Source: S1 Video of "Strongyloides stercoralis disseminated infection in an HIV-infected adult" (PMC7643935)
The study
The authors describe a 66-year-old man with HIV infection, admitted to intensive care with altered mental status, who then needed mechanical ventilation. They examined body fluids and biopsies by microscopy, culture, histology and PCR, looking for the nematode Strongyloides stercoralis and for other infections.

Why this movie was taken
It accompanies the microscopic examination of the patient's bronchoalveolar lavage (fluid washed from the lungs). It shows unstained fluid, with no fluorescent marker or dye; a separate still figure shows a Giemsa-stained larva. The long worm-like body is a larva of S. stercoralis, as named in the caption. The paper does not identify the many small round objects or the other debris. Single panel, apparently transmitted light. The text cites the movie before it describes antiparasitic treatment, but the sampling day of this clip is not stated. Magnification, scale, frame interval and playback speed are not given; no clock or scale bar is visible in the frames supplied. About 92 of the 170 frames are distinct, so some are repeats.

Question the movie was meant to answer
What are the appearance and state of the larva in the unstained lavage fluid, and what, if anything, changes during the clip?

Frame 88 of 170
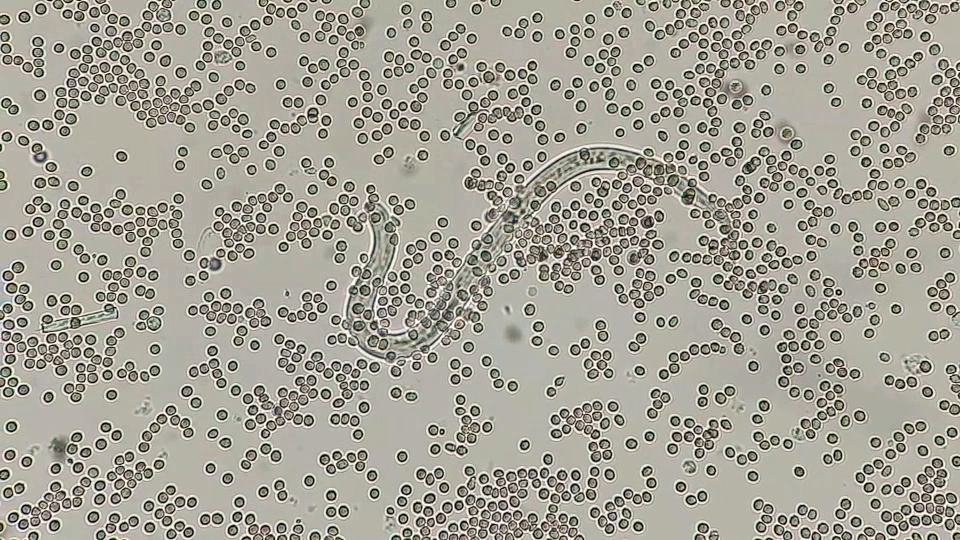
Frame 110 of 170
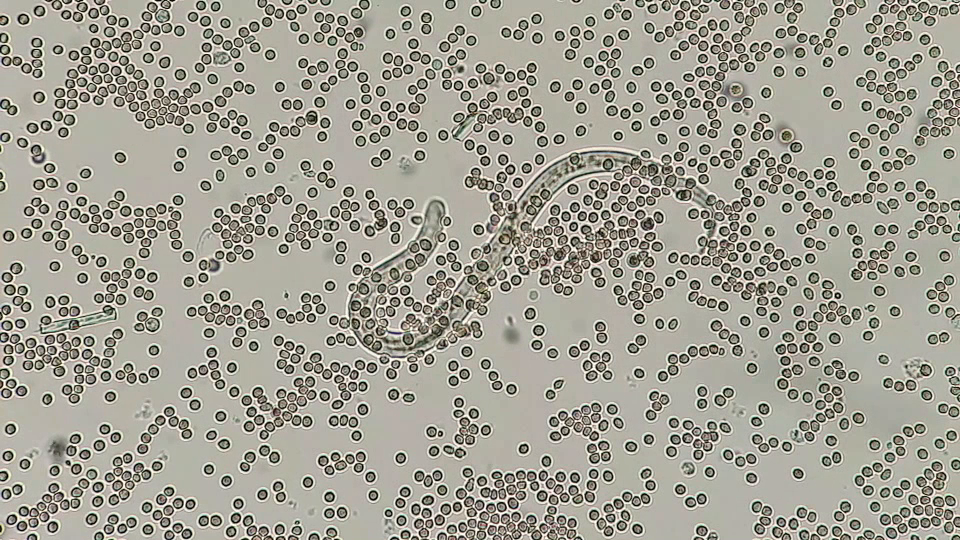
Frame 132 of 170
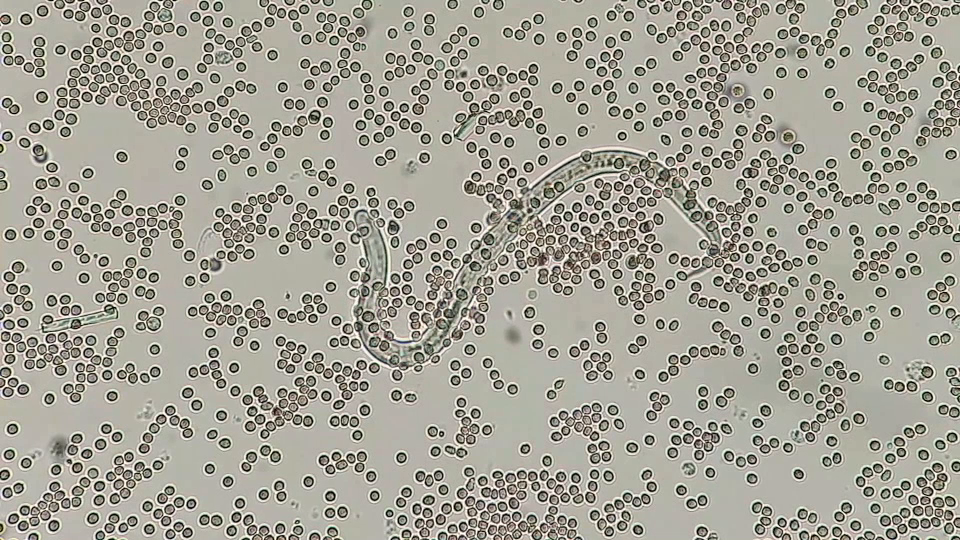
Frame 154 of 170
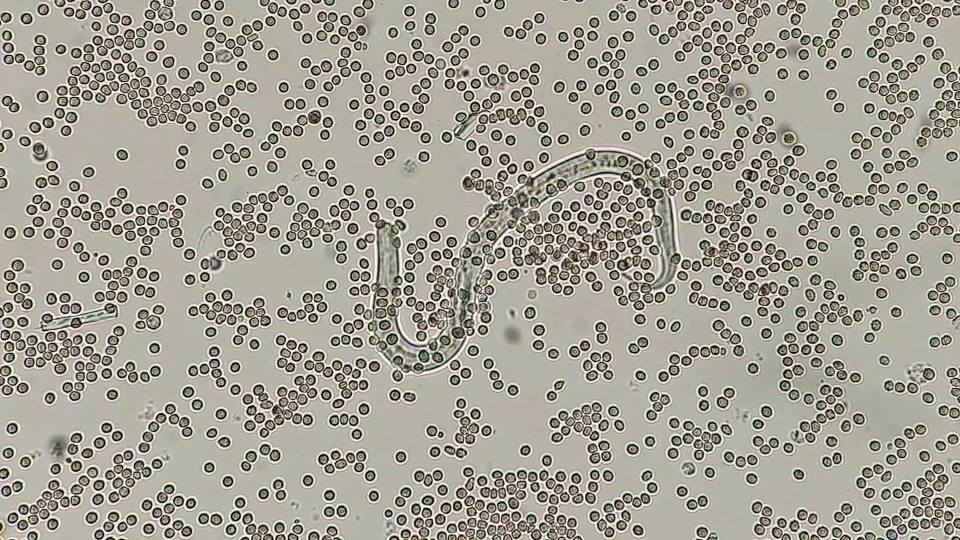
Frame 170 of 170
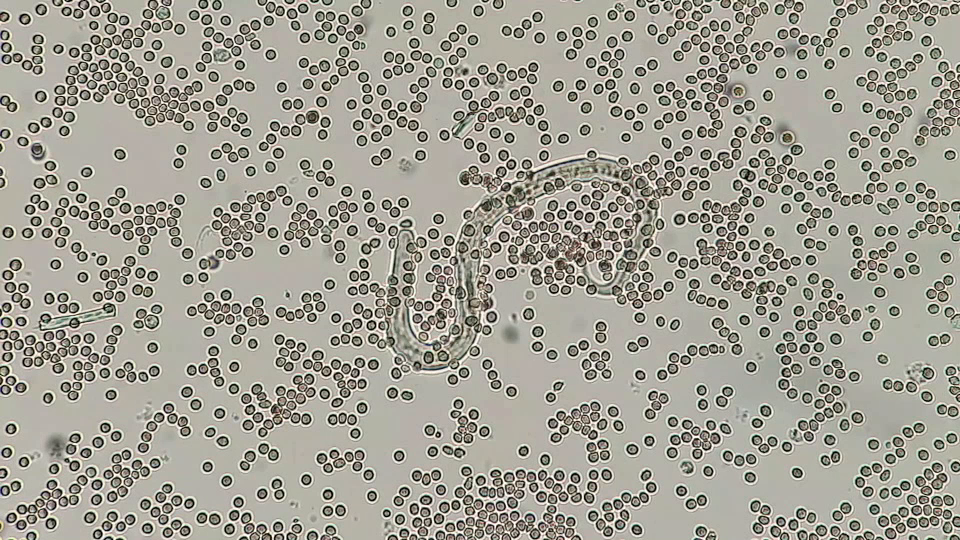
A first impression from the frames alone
Motor activity moves from large head swings to a sustained tail curl, and the body becomes more compact. Frames show repeated wide head swings up to about frame 126. The tail then draws steadily under the arch until it forms a tight hook, while the head makes only smaller movements. The two ends finish closer together than at the start. The notes found that the granule slide no longer follows the head during this phase, so the rear bend is not simply recoil from the front. Inference: front and rear motor regions can act separately, and the larva may be changing behavioural state, for example starting to coil, attempting reversal, or responding to lamp heat, cooling or drying. The clip ends before the curl relaxes, so it may be either one phase of ordinary movement or a lasting change.

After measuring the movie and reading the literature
Lung-fluid worm larva curls its tail under
In one short clip, one threadworm larva from lung fluid swings its head three times while its body slides to and fro, then stays shifted slightly backward and folds its rear end into a deepening hook that had begun before the last big head swing ended.

This is one curl in one larva in one movie. Tests of its cause cannot be run: there is no clock, temperature, muscle signal, repeat, or footage beyond the last frame.

What is seen is a larva that stays in place and folds its rear. With camera drift removed and the midline traced at 18 frames, the tail bends 43-70 degrees in frames 1-88, 83-107 in frames 97-117, about 115-120 at 131-150 and 158 at 170. Jitter error is 6-11 degrees, though the tip is partly hidden at frames 1, 88 and 126. The rear arch deepens from about 32 to 93 degrees. The ends finish 0.29 body lengths apart, against 0.53, without change in traced length.

The stated timing is wrong. The tip hooks back by frames 92-104, before the third head swing peaks at 112-117. Nor does the head quieten much: its range is 39 degrees to frame 126 and 33 after. The mid-body returns to its starting bend.

Body sliding is the clearest change. Gut granules slide headward and tailward with three head swings, closely tied to head angle in the 10 keyframes to 126 (rank correlation -0.90), but not in the 8 afterwards (0.23), when the body stays near its tailward extreme. These are few, linked time points.

Is the rear bend active? Probably. It grows while granules move headward (97-107) and again with hardly any slide (145-160). The front U-bend keeps its sign in 18 of 18 traced frames, so no wave from the head is seen to cross it. But some results point the other way. Over all frames, arch and tail bend rise with tailward slide (0.85 and 0.76), as passive folding would predict, and after frame 126 tail bend rises with head angle (0.85). Full front-rear independence is therefore not shown. An order from rear to front, which I first proposed, does not survive: the mid-body bend fluctuates and was deep from the start.

A backing or turning phase is plausible but unproven, since there is no backward travel and no travelling wave. A lasting response to heat, drying or injury cannot be excluded.

The paper says only that the larva is 'moving', and none of its figures or its table shows movement. The nearest work is on C. elegans, where tail-led bending can be uncoupled from the head after ablation; S. stercoralis larvae are known to reverse and turn. What remains new is a posture record of one larva in lung fluid, of modest interest.

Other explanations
Two separate questions, so probabilities do not all sum to one.
WHAT BENDS THE REAR (1 event):
1) Passive folding by body slide and packed cells. For: arch and tail bend track tailward slide over 18 frames (rho 0.85, 0.76); the biggest tailward stroke (112-146, about 36 px) falls within the fold; the tail lies in a cell raft. Against: the curl grows 83 to 103 deg (97-107) while granules move headward, and deepens at 145-160 with about 3 px of slide; similar slide at 57 (+10) gave no hook. 0.22.
2) Late part of a wave begun at the head. For: frame interval unknown, clip short, tail-head rho 0.85 after 126. Against: front U keeps its sign in 18 of 18 frames. 0.10.
3) Artefact of drift, repeated frames or tracing. For: one unblinded tracer; hidden tips at 1, 88, 126. Against: registered; the hook is plain by eye, and a rise of about 100 deg far exceeds 6-11 deg jitter. 0.03.
WHAT IT MEANS:
4) Lasting state change or coiling from heat, cooling, drying or injury. For: the hook is still deepening at the last frame. Against: head keeps swinging, mid-body posture returns to its start value. Cannot be excluded; 0.25.
5) Ordinary reversal or turn: 0.4. 6) Other ordinary or unclassified movement: 0.35.

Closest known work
NEAREST: PMC5780044 (opened in passages). C. elegans backward movement is a posterior-to-anterior bend wave; after motor-neuron ablation the head can oscillate out of phase with slow tail-led bending. Same: slow rear bend while the head still moves. Differs: species, ablation, many animals, full curvature records showing travelling waves, which this clip lacks.
PMC5780042 (passages): head and tail of C. elegans can oscillate at different frequencies, uncommonly even without internal perturbation. Differs: rhythmic, other species.
PMC12350745 (passages): S. stercoralis infective larvae reverse and turn during skin penetration. Same species; different stage/setting; no tail posture in passages read.
PMC4133384 (passages): speed and turn frequency of crawling S. stercoralis infective larvae.
PMC11784425 (passages): larvae in sputum and lavage wet mounts, morphology only in passages read.
PMC7271055 (passages): motile larvae in stool, no movement measures.
PMC6062986, PMC4657007: search hits only, not opened.
LEFT AS NEW: only a measured posture sequence for one S. stercoralis larva in lavage; no new principle.

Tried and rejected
Whole-frame difference as activity: dominated by camera shake. Summed frame-to-frame granule shifts: r as low as 0.31 (55) and 0.38 (128), replaced by matching to fixed references. Matches at about 0.4-0.6 with jumps ignored as lost lock; frame 1 reference fails at 170. Onset at frame 126: rejected. Body shortening: rejected. Rear-to-front spread of the bend: claimed in my first draft, withdrawn because hidden tips and the fluctuating mid-body bend do not support the order. 'Tail clearly independent of head': narrowed after correlation with head angle of 0.85 (n=8) after 126. Real speeds, sizes and durations: not computed, no clock or scale.

